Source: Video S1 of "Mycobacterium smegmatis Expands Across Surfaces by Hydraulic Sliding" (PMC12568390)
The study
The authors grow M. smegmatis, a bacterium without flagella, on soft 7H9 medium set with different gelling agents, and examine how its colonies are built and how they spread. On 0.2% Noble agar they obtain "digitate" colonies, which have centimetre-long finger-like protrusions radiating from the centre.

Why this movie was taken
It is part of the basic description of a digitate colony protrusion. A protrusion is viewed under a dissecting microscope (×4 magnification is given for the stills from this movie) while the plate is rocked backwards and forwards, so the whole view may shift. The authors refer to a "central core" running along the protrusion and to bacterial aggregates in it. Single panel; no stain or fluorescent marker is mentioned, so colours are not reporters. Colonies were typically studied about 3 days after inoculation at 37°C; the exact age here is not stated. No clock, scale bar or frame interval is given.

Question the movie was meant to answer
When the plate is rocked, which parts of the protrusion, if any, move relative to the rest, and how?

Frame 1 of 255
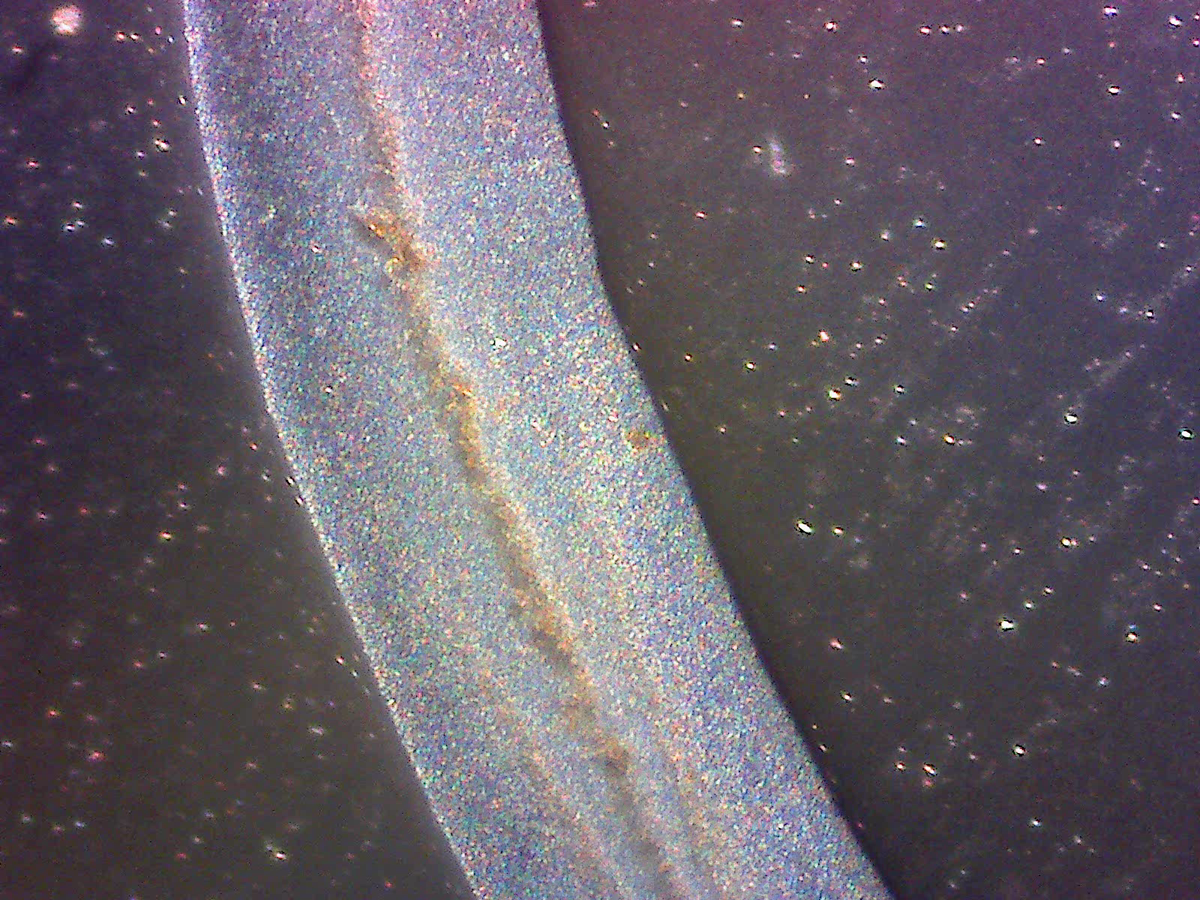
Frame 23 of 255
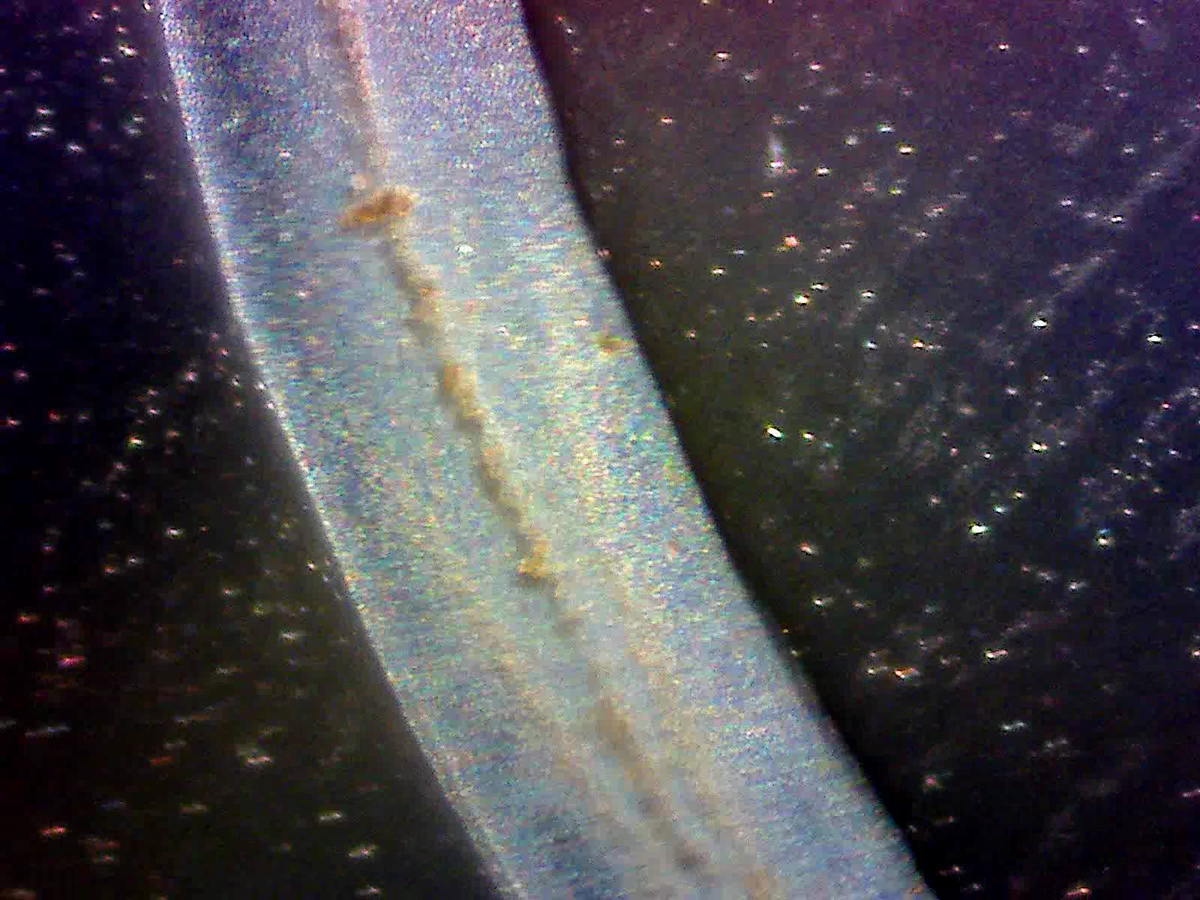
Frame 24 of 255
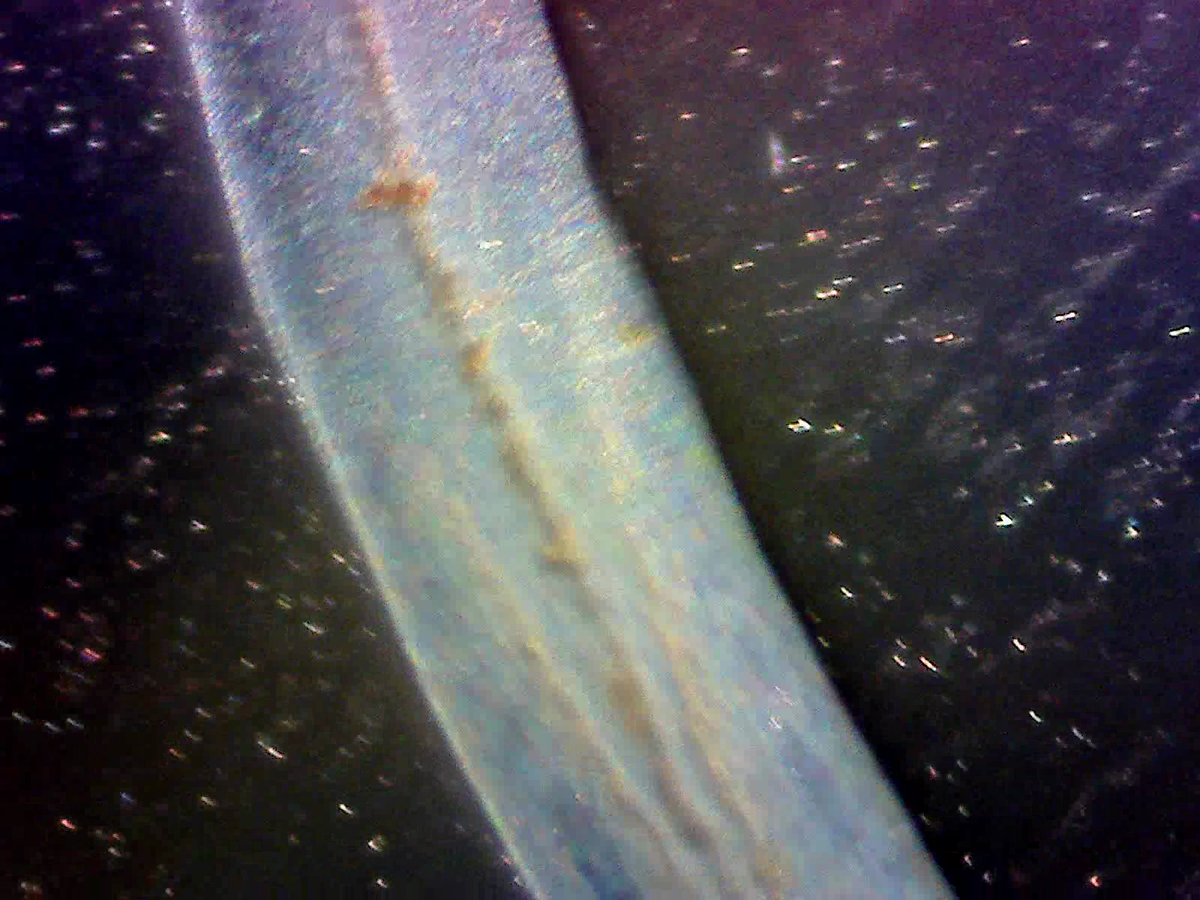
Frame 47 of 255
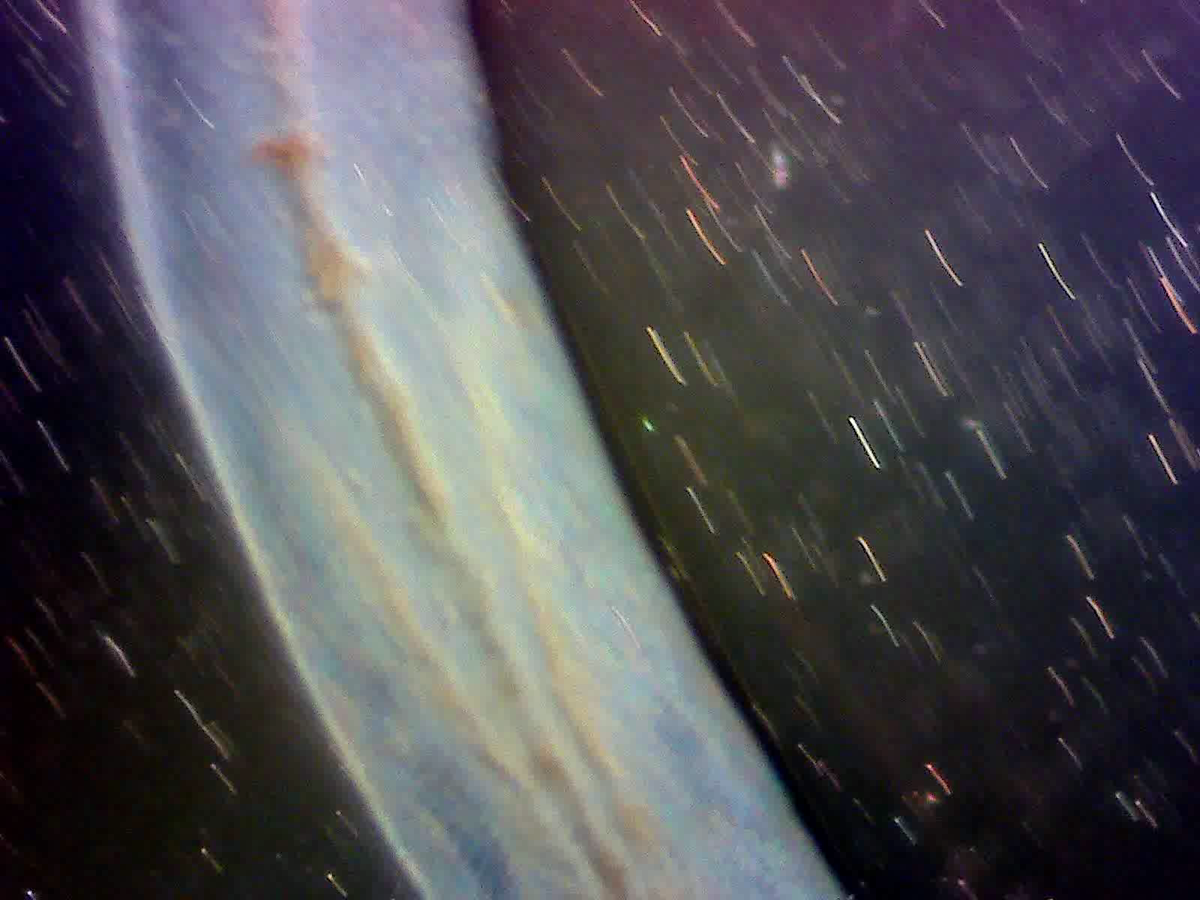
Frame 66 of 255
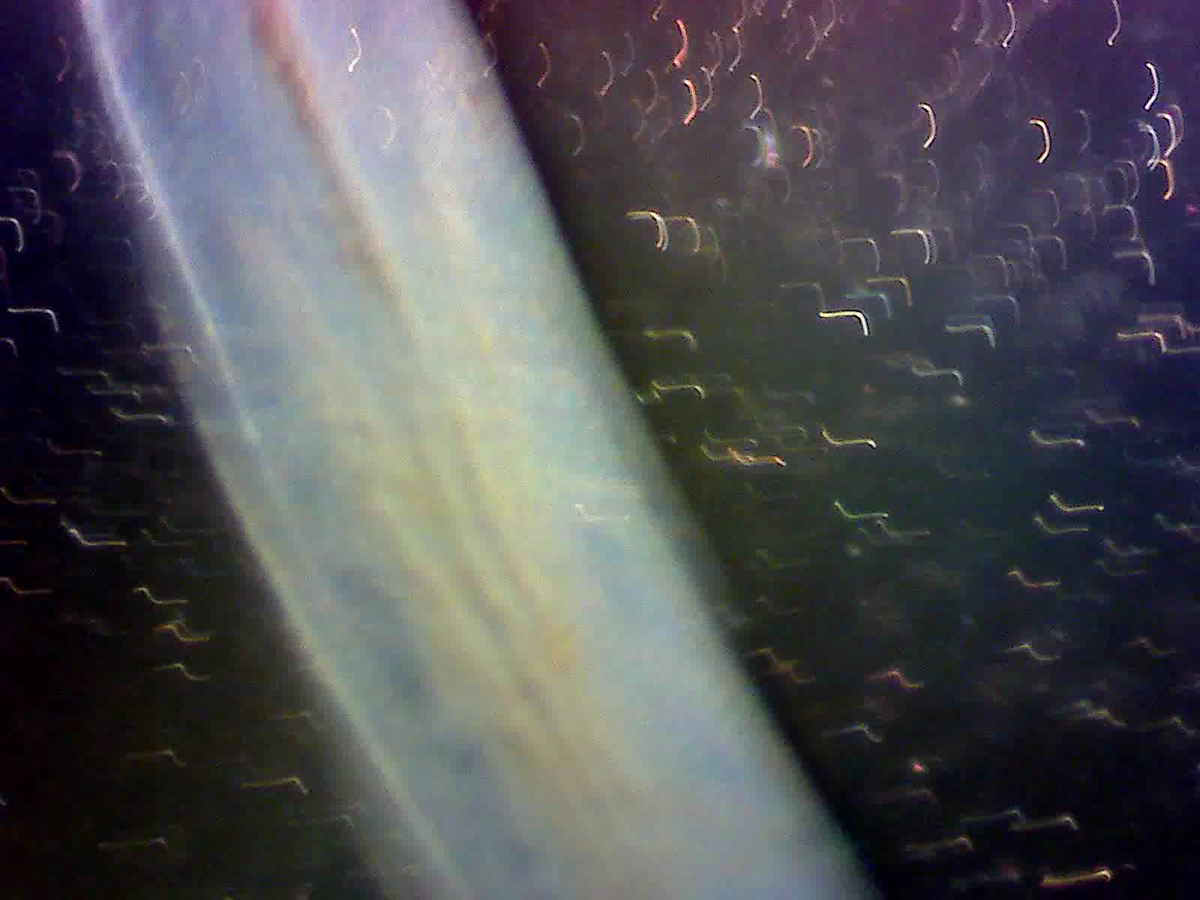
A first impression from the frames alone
A core of bacterial aggregates slides lengthwise beneath a surface film that does not move. Seen: the large core aggregate moves out and back along the finger by up to about one finger width, while the margins, the small marginal aggregate and the granule pattern, including granules above the core, keep their mutual positions. Inference: the finger is layered, with a coherent roof (probably a pellicle) over a liquid lumen carrying clumped cells. A non-flagellated colony would then have an internal conduit able to move cells in bulk. Liquid is inferred; recoil of a tethered elastic strand could contribute to the returns.

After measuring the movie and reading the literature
Clumps slide lengthwise under a still colony skin
When the plate is rocked, clumps in the core of one colony finger slide back and forth along it while the skin over them stays put, which is what the authors took this movie to show and say in their paper.

The movie shows one finger of one digitate M. smegmatis colony while its plate is rocked. The first reader saw the brown core slide lengthwise beneath a still surface and inferred a skin over liquid. The observation holds, the inference is well supported, and both are already in the paper.

What cannot be tested here comes first. The movie has no beads in the fluid, no section and no tilt record, so liquid, gravity and a hollow lumen are not shown by its pixels. The other movies opened do not help: with the pellicle removed I found no clear flow, and the time-lapse is not rocked.

What is seen: relative to a small aggregate at the margin, one large core aggregate goes from 0 px at frame 8 to +209, to -99 and to +412. That is about 510 px, or one and a half finger widths by my estimate. Away from the core, 97-100% of granule blocks follow one common transform within 2 px in 8 of 8 sharp pairs. Over the core the granules also stay: their correlation peaks at exactly zero shift in 5 of 5 early frames and 3 of 3 later ones, and a deliberate 60 px displacement is detected 2 of 2 times.

Some results point the other way. Over the core only 34-41% of single blocks match within 2 px after the core moves. I read this as different clumps showing through a fixed layer, which is inference. In a later stretch most of the core pattern shifts only 9-10 px although one clump appears to move further. So I do not claim that the whole core slides, and partial attachment remains possible. An elastic strand as the main cause is unlikely but not excluded: the aggregate sits at three different places in focused frames and its outline changes, yet the tilts are unknown.

The paper states the result outright. Figure 1d shows stills from this movie, and its legend says nothing outside the channel moved. The movie legend gives fluid mobility of the core as its purpose. Dye injection, fluid release, pellicle peeling and the cleft below support it, and Figure 5 draws the layout. The nearest independent paper I opened describes open, surfactant-driven canals in Pseudomonas colonies.

Verdict: a real effect in one finger, correctly interpreted, and the intended result of the movie. My measurements add numbers and no new biology.

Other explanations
1. Parallax or refocus of a static core (<2%). For: plate tilts, focus changes. Against: about 510 px along one axis, and different positions in in-focus frames 8, 22 and 43.
2. Elastic tethered strand (about 5% as main cause; partial attachment quite possible). For: motion reverses; much of the core pattern shifts only 9-10 px late in the movie. Held positions alone do not exclude it, because a plate held at different tilts would hold a strand at different positions. Against: three positions (0, +104, about -90) in focused frames, presumably at similar tilt (inference), and outline changes.
3. Clumps on top of the skin (<3%). For: loss of granule correlation over the core. Against: zero-lag granule peak persists in 8 of 8 frames.
4. Skin moving with the core (<2%). Against: no granule peak away from zero in those 8 frames; the control shift is detected 2 of 2 times.

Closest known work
PMC12568390 (opened; source): same movie, same observation, same interpretation. Nothing biological is left as new; only the numbers are mine.
PMC9633063 (opened, passages read): nearest independent paper. Same: centimetre-long channels carrying cells, including in non-flagellated P. aeruginosa mutants. Differs: free-surface open channels driven by surfactant gradients, no roof. It cites earlier pipe-like closed conduits in colonies.
PMC6470179 (abstract only): centimetre-scale flow in flagellated colonies.
Bartling et al. 2018 (Roseobacter liquid-filled channels): known only from the source's citation; search did not find it.

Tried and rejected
Colour block matching locked on to fixed granules and gave near-zero core motion; replaced by aggregate tracking. Whole-core correlation is ambiguous after motion, so no core speed or rigid plug is claimed. First search range of 90 px was too small. Handling, blur and refocus run throughout, so surface tests use sharp frames only. S2 matching gave edge artefacts and no usable flow. In frames 124-149 my path left the main core below about 300 px, so those over-core values (r about 0.6) are not counted as evidence. My earlier statements that the core is at rest after frame 63, and that held positions argue against a tether, were too strong and are withdrawn. Strands in the lower finger were not tracked separately.

